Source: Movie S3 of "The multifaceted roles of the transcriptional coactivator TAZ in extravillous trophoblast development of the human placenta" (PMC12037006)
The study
The authors lower or block the HIPPO-pathway coactivator TAZ in several human trophoblast models (primary cells, stem cells, organoids, JEG-3 cells, villous explants) and test what it does in extravillous trophoblasts (EVTs), the invasive cells of the placenta.

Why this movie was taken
It is the control of a live-imaging set on primary EVTs. The cells were purified from first-trimester placenta by the EVT surface marker HLA-G, seeded on fibronectin, and transfected with GFP plasmids and non-targeting control siRNA; a companion movie uses TAZ siRNA. Green is GFP in the transfected cells, so only some cells are labelled; it marks cells and does not report TAZ. Grey is a transmitted-light view of all cells. Single panel. Imaging (Lionheart FX automated microscope) began one day after seeding and transfection; the printed clock, apparently hours:minutes, runs from 0:00 to 44:15. Frame interval not stated. Scale bar 200 µm.

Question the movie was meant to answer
How do control EVTs behave over about 44 h, in shape, movement and contact with neighbours, and does any cell fusion occur?

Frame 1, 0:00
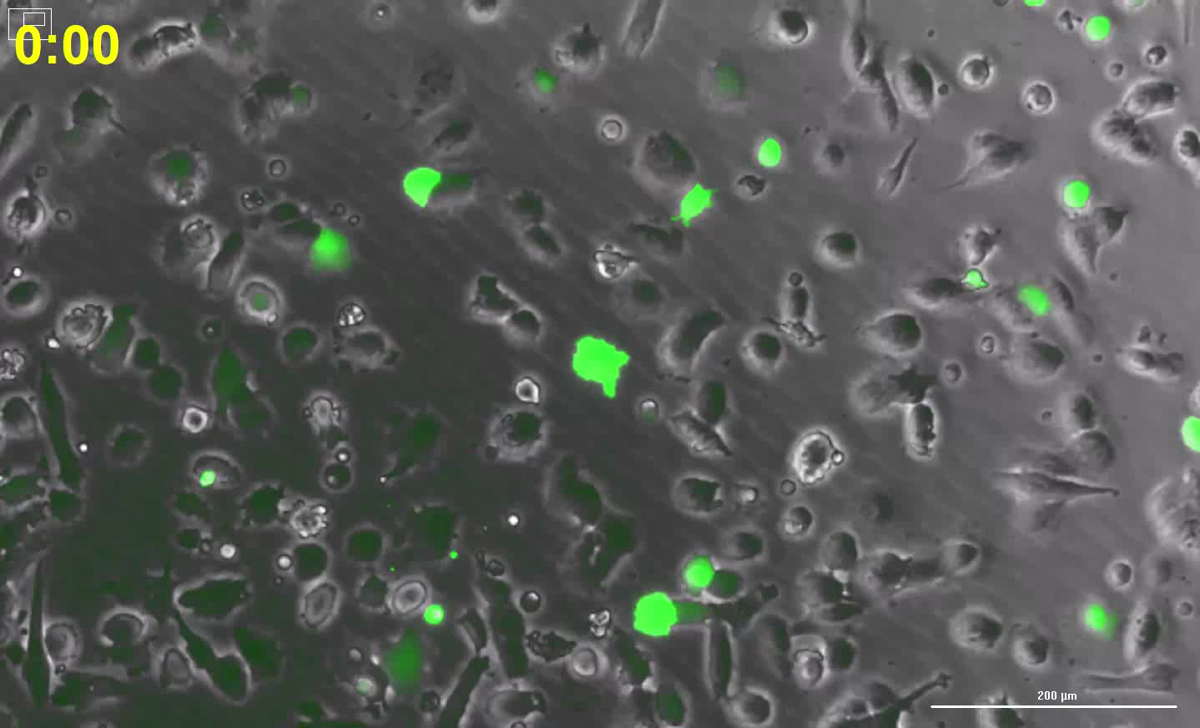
These cells are primary extravillous trophoblasts, the HLA-G-positive cells that leave the tips of anchoring villi and invade the maternal decidua and spiral arteries. In the placenta they detach from a proliferating cell column, stop dividing, often become tetraploid by endoreduplication and later senescent (PMC6200260), and crawl through matrix. Integrins such as α5β1, a major fibronectin receptor on these cells (PMC6912793), grip fibronectin while actin pushes the front forward and myosin pulls up the rear. Multinucleated trophoblast giant cells lie deep in the decidua and myometrium (PMC7916661), so fusion is a real possible fate, distinct from villous syncytium formation. TAZ, a HIPPO-controlled coactivator that works mainly through TEAD factors, is left intact here, so this culture sets the baseline for motility, contact and fusion.

One day after seeding, the cells have attached but the population is uneven. Many are compact ovals, others have stretched into spindles with tapered ends, and most sit singly or in pairs and small groups rather than in a sheet, fitting a non-epithelial, migratory type. Small, refractile round bodies among them are probably dying or unattached cells. A minority express GFP strongly; a few of these have short protrusions, while many remain round. Touching cells keep visible borders, but a single frame cannot reveal movement or exclude earlier fusion.

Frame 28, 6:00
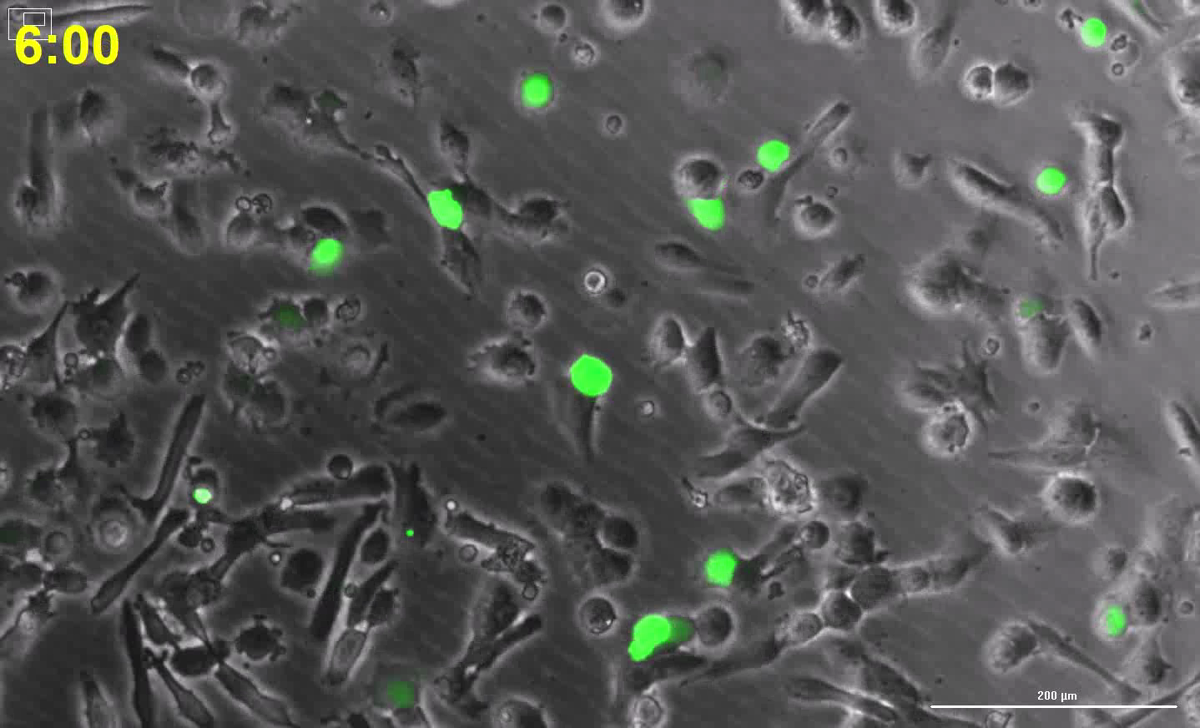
The EVTs are polarising and starting to crawl, with shape changing faster than position. Many compact ovals have become long spindles by 6:00, most densely among the crowded cells at the lower left, where few were elongated at the start. Elongated cells also touch end to end in short chains, then shift partners. This fits fibronectin-engaged integrins stabilising adhesions while actin and myosin pull the cell along one axis, though neither is visible here.

The large central GFP cell shows how reversible this is: it keeps remodelling its protrusions, draws out a tapered tail by 4:30, then has rounded by 6:00, having moved little. Rounding could be retraction, loosened adhesion or early stress. One small, round GFP cell is gone by 3:00, probably detached or dead.

Several GFP cells meet unlabelled neighbours without GFP visibly filling them, and one bright cell stays distinct from its dim partner. That argues against fusion at these contacts, but unlabelled pairs cannot be judged this way.

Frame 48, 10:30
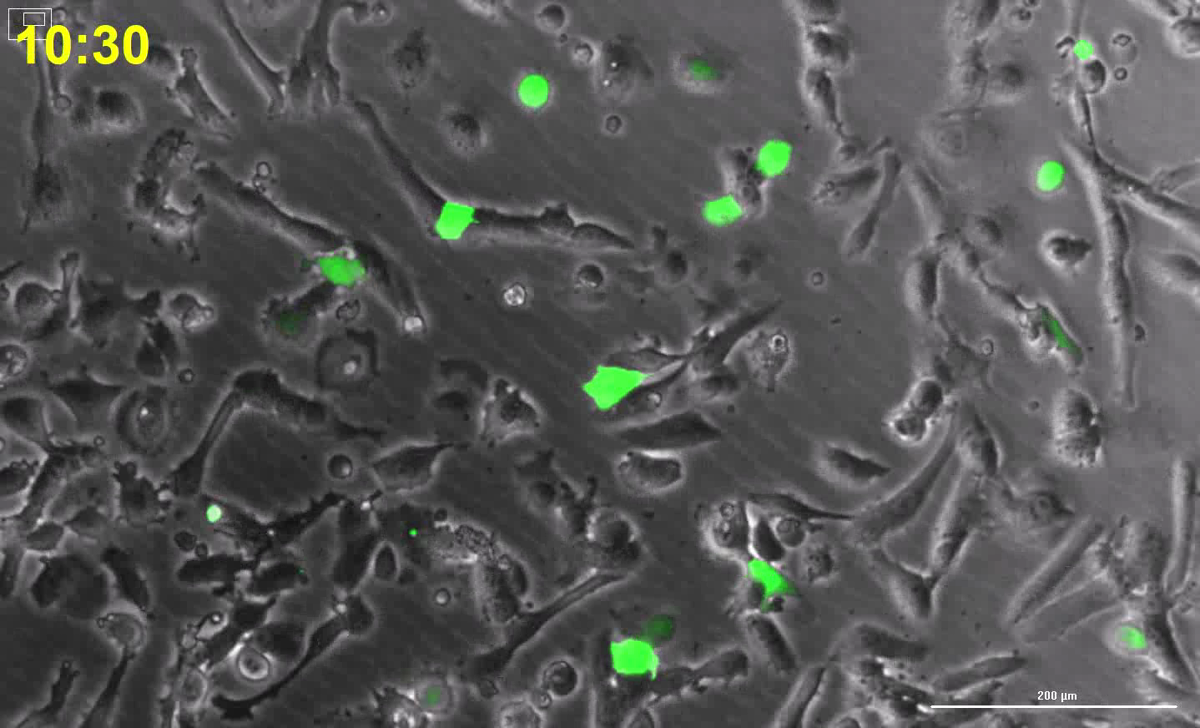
The EVTs now cycle between extended and compact shapes, so elongation is a passing phase of crawling and not a fixed end state. Many long spindles in the crowded lower-left group have shortened into polygonal or star-shaped cells, while long, thin cells have appeared toward the top and right.

The central GFP cell stays rounded until about 8:15, then spreads as unlabelled neighbours gather beside it, becoming a wedge pointing into their contact by 10:30. That recovery makes early death an unlikely reason for its rounding. Contact may promote its spreading, but renewed fibronectin adhesion alone could explain it. Another GFP cell, lower down, extends a process at 6:45, withdraws it within 45 minutes, then stretches along a small cluster, consistent with rapid actin-driven protrusion and contractile retraction. A few round GFP cells barely change, so motility is uneven.

GFP remains confined despite these contacts, and the bright cell still has a distinct dim partner, giving no sign of fusion among them.

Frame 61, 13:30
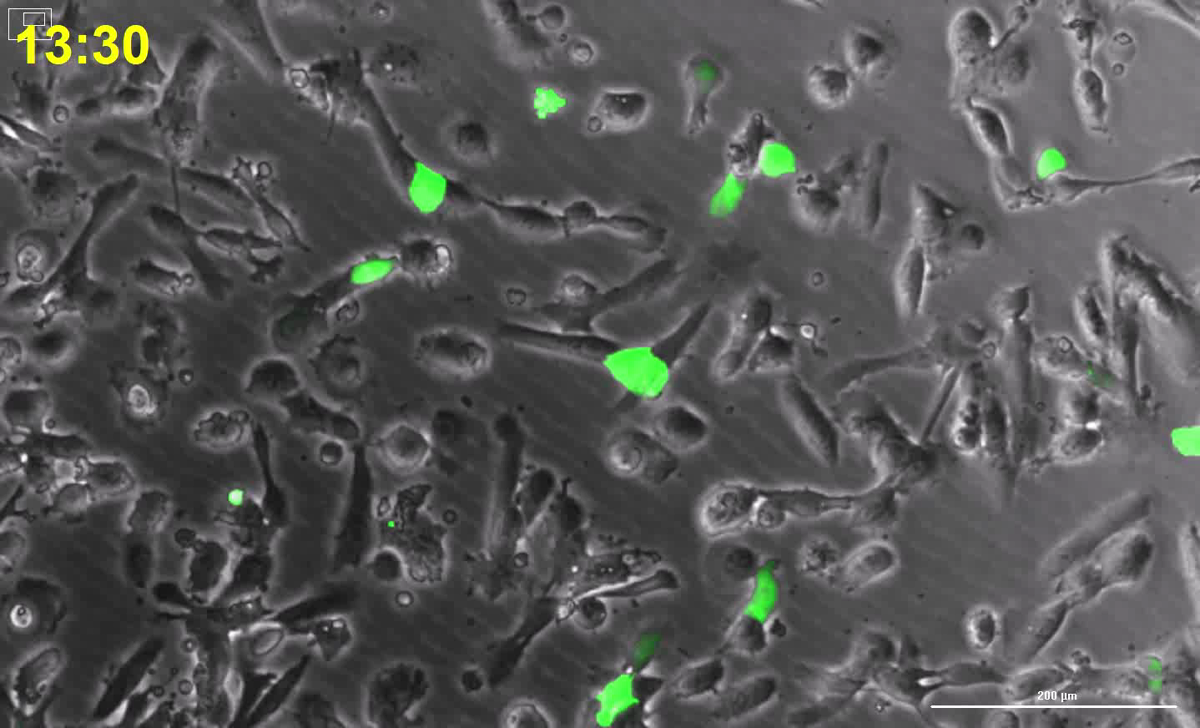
Crawling and cell loss now run side by side, so the control culture itself has some attrition. One GFP cell near the top, smooth and round through 12:45, is knobbly by 13:30. This resembles apoptotic blebbing, though non-lethal blebbing could look similar. Within the same 45 minutes, GFP in a lower-right cell falls about fivefold, to two dim patches, just as it lies against unlabelled neighbours. Being partly covered or out of focus could do this as well as leakage, so this cell is not clear evidence of death.

Other EVTs make real headway. The GFP cell between two long neighbours shifts about 35 µm along one of them over three hours, perhaps using it as a guide. Another rounds at 11:15, then becomes a spindle by 12:00, repeating the compact-to-extended cycle quickly.

The central GFP cell retracts its wedge, then broadens where two slender unlabelled cells meet or overlap it. GFP stops sharply at those extensions, and the bright cell and its dim partner move together without equalising. Both favour contact over cytoplasmic mixing, so fusion still has no support among labelled cells.

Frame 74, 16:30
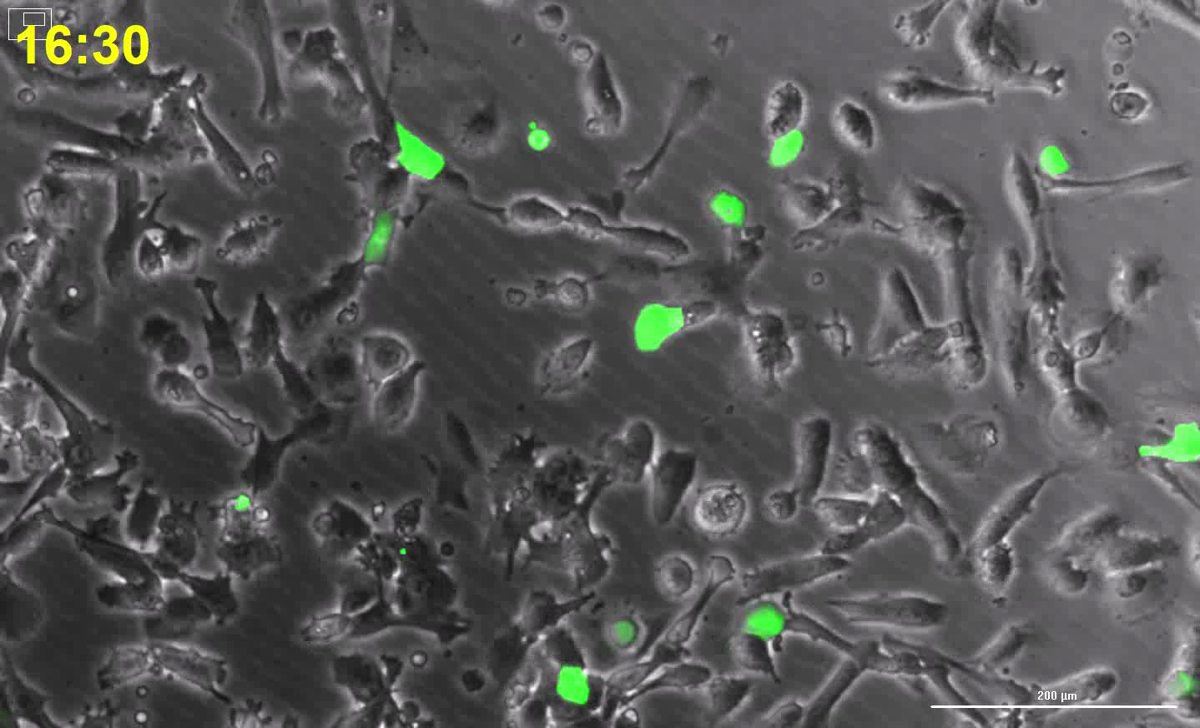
The EVTs are now letting go of neighbours as readily as they meet them, and the partings give a stronger fusion test than contact alone. The central GFP cell is drawn into a point toward its slender unlabelled neighbour at 15:00. By 15:45 they have separated and the GFP cell has rounded, probably through adhesion release and actomyosin recoil. The neighbour leaves without visible GFP, so the two had not fused. The lower bright cell and its dim partner also part, still unequal in GFP. Two touching GFP cells near the top separate as well, but matched labels make them uninformative.

The knobbly GFP cell shrinks into a small ball with one bud by 15:00 and stays that way, which favours death over reversible blebbing. By contrast, the lower-right cell whose GFP had broken into patches is one compact bright body again by 14:15, so it had probably been covered or out of focus. Likewise, one of two unlabelled cells below the central GFP cell is rough and blebbed at 14:15, yet two spread cells occupy that spot by 15:00. If they are the same pair, blebbing alone does not mark a dying EVT.

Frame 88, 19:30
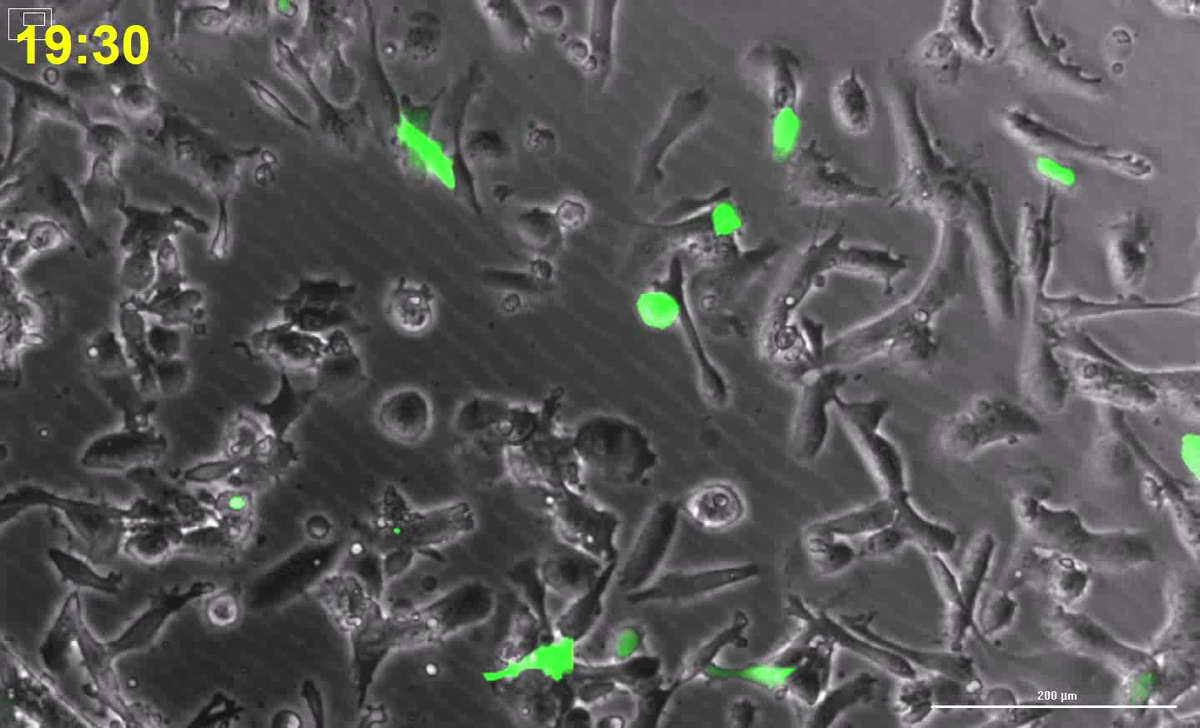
Several long-compact EVTs now switch into crawling form, so a round shape need not mean that a cell is immobile or dying. The bright lower GFP cell stays compact at 17:15, sprouts short protrusions by 18:00 and has a long process by 19:30. The GFP cell to its right becomes a thin spindle roughly 40 µm away. This fits renewed fibronectin adhesion with actin-driven extension. The central GFP cell remains rounded while an unlabelled spindle, probably one that crawled about 100 µm in 90 minutes, arrives beside it without visible GFP.

The budded GFP ball loses its signal between 18:45 and 19:30, leaving a small grey body. This suggests membrane leakage, strengthening the case for death.

Near the top, the dim GFP cell joins its bright neighbour by 18:00. A fainter patch still borders the bright body at 19:30, favouring overlap over mixing, though two labelled cells cannot exclude fusion. Unlabelled clusters remain equally unresolved.

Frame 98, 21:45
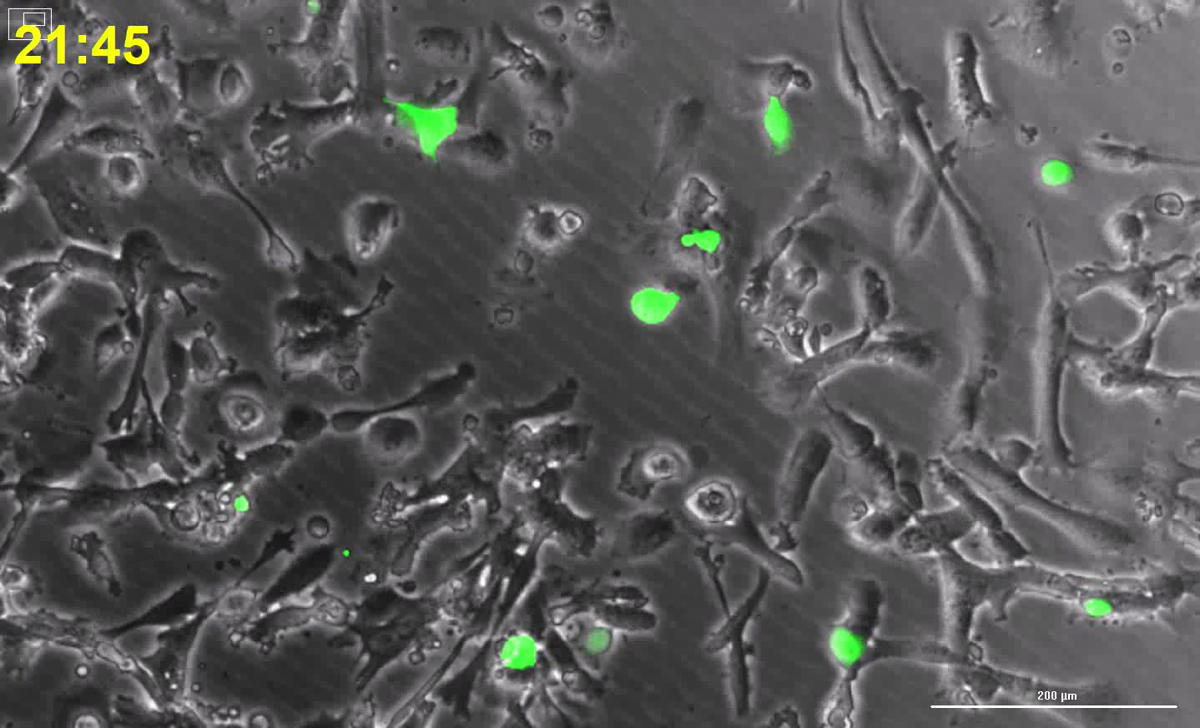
Several labelled EVTs now enter the compact phase together, while many unlabelled neighbours stay extended, so the shape cycle is not synchronised across the culture. The bright lower GFP cell withdraws its long process by 20:15 and is round by 21:45, although unlabelled spindles converge around it. Contact alone therefore does not keep an EVT spread. The GFP spindle to its right shortens while its body advances about 75 µm, which fits rear release and myosin contraction pulling the cell forward, so compaction can be part of travel.

The central GFP cell ruffles briefly at 21:00 but stays put. Its spindle neighbour has gone by 20:15, and no unlabelled cell nearby gains visible GFP. The right-hand GFP cell also rounds as its long neighbour moves off unlabelled. Both partings again argue against fusion.

The small GFP cell above the central one becomes lobed from 21:00, and the dim lower GFP cell rounds and fades. Either could be early death, but lobing alone may be reversible blebbing.

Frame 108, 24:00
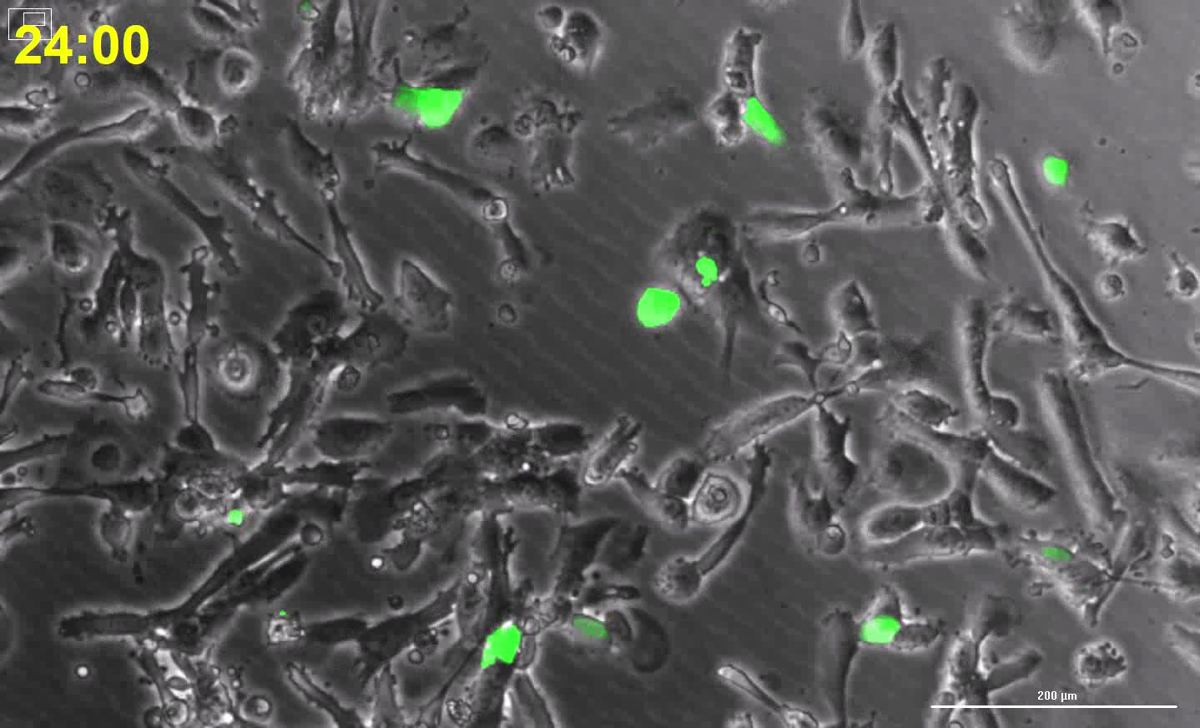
Unlabelled EVTs in the upper left, compact at 21:45, are now long spindles, so the extension phase moves to a new part of the culture. The central GFP cell shows how brief probing can be: still round at 22:30, by 23:15 it has a thin process, tens of micrometres long, reaching a neighbour, and it is compact again by 24:00. Actin-driven extension followed by myosin-driven recoil would fit.

The bright lower GFP cell turns from round to angular, probably re-adhering. The dim one beside it, which I flagged as possibly dying, becomes a clear oval again, weakening that reading.

The lobed GFP cell shows two separate bodies by 22:30 and visibly less GFP, against a spreading unlabelled cell. The pieces touch again by 23:15 and the signal then holds steady, so partial covering by the neighbour or a shed bleb fits at least as well as death. Its GFP stays compact, unlike fusion. The lower-right GFP cell dims about fivefold at 22:30 where it meets an unlabelled cell and partly recovers by 23:15; covering or a focus shift is likelier than leakage or fusion, since no neighbour visibly gains GFP. The upper pair still has unequal GFP six hours after meeting, further favouring separate cells.

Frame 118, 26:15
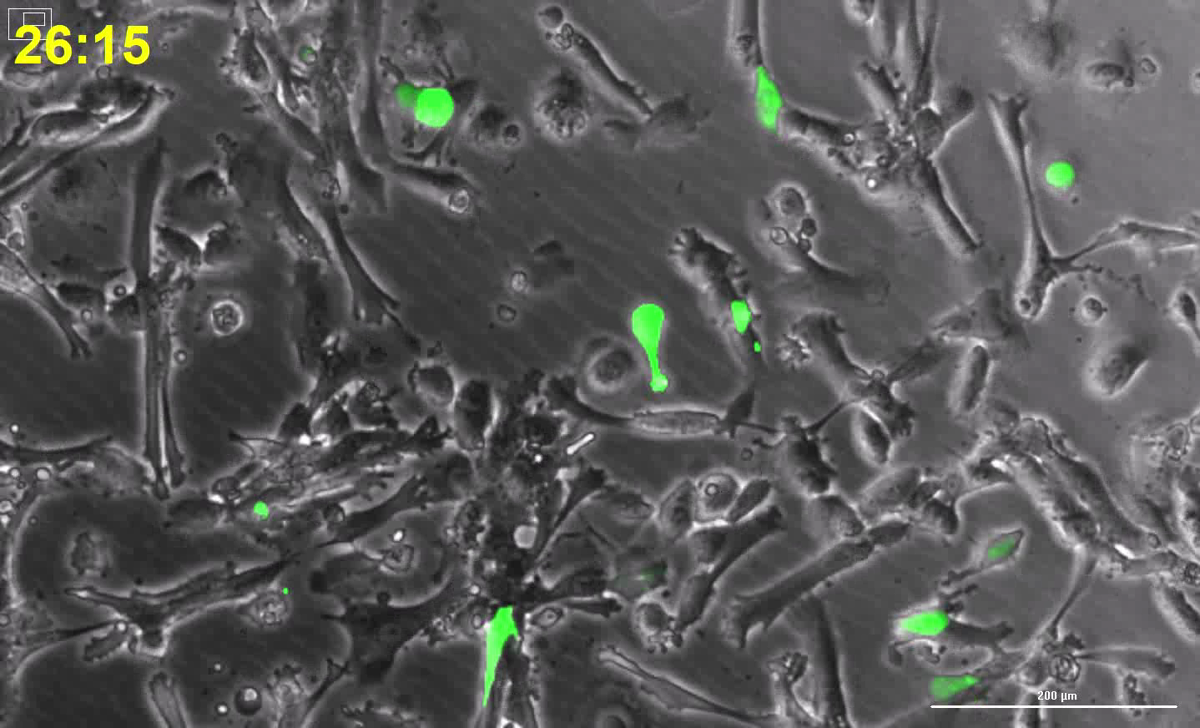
The EVTs keep cycling between rounding and extension, and the central GFP cell sends out a longer probe. It spreads slightly at 24:45, forms a small point by 25:30, and by 26:15 is a teardrop about 70 µm long, its stalk ending in a small bulb near an unlabelled spindle. Actin-driven extension with adhesion at the tip would fit. The lower bright GFP cell also lengthens, into a tapered wedge.

The lobed GFP cell is now one compact body with a small bead beside it, and it travels about 45 µm with the unlabelled EVT as that cell elongates. By 26:15 its size and total GFP are close to those at 24:00. A small cell dragged along, a surface-attached remnant or an engulfed one could all look like this; fusion should instead spread soluble GFP through the carrier.

The dim lower-right GFP cell, almost invisible from 24:45 to 25:30, shows as an intact spindle by 26:15; if it is the same cell, covering or focus explains its dimming better than leakage. Another GFP cell crawls in from the lower edge. The upper pair stays unequal in GFP, and no unlabelled neighbour visibly fills.

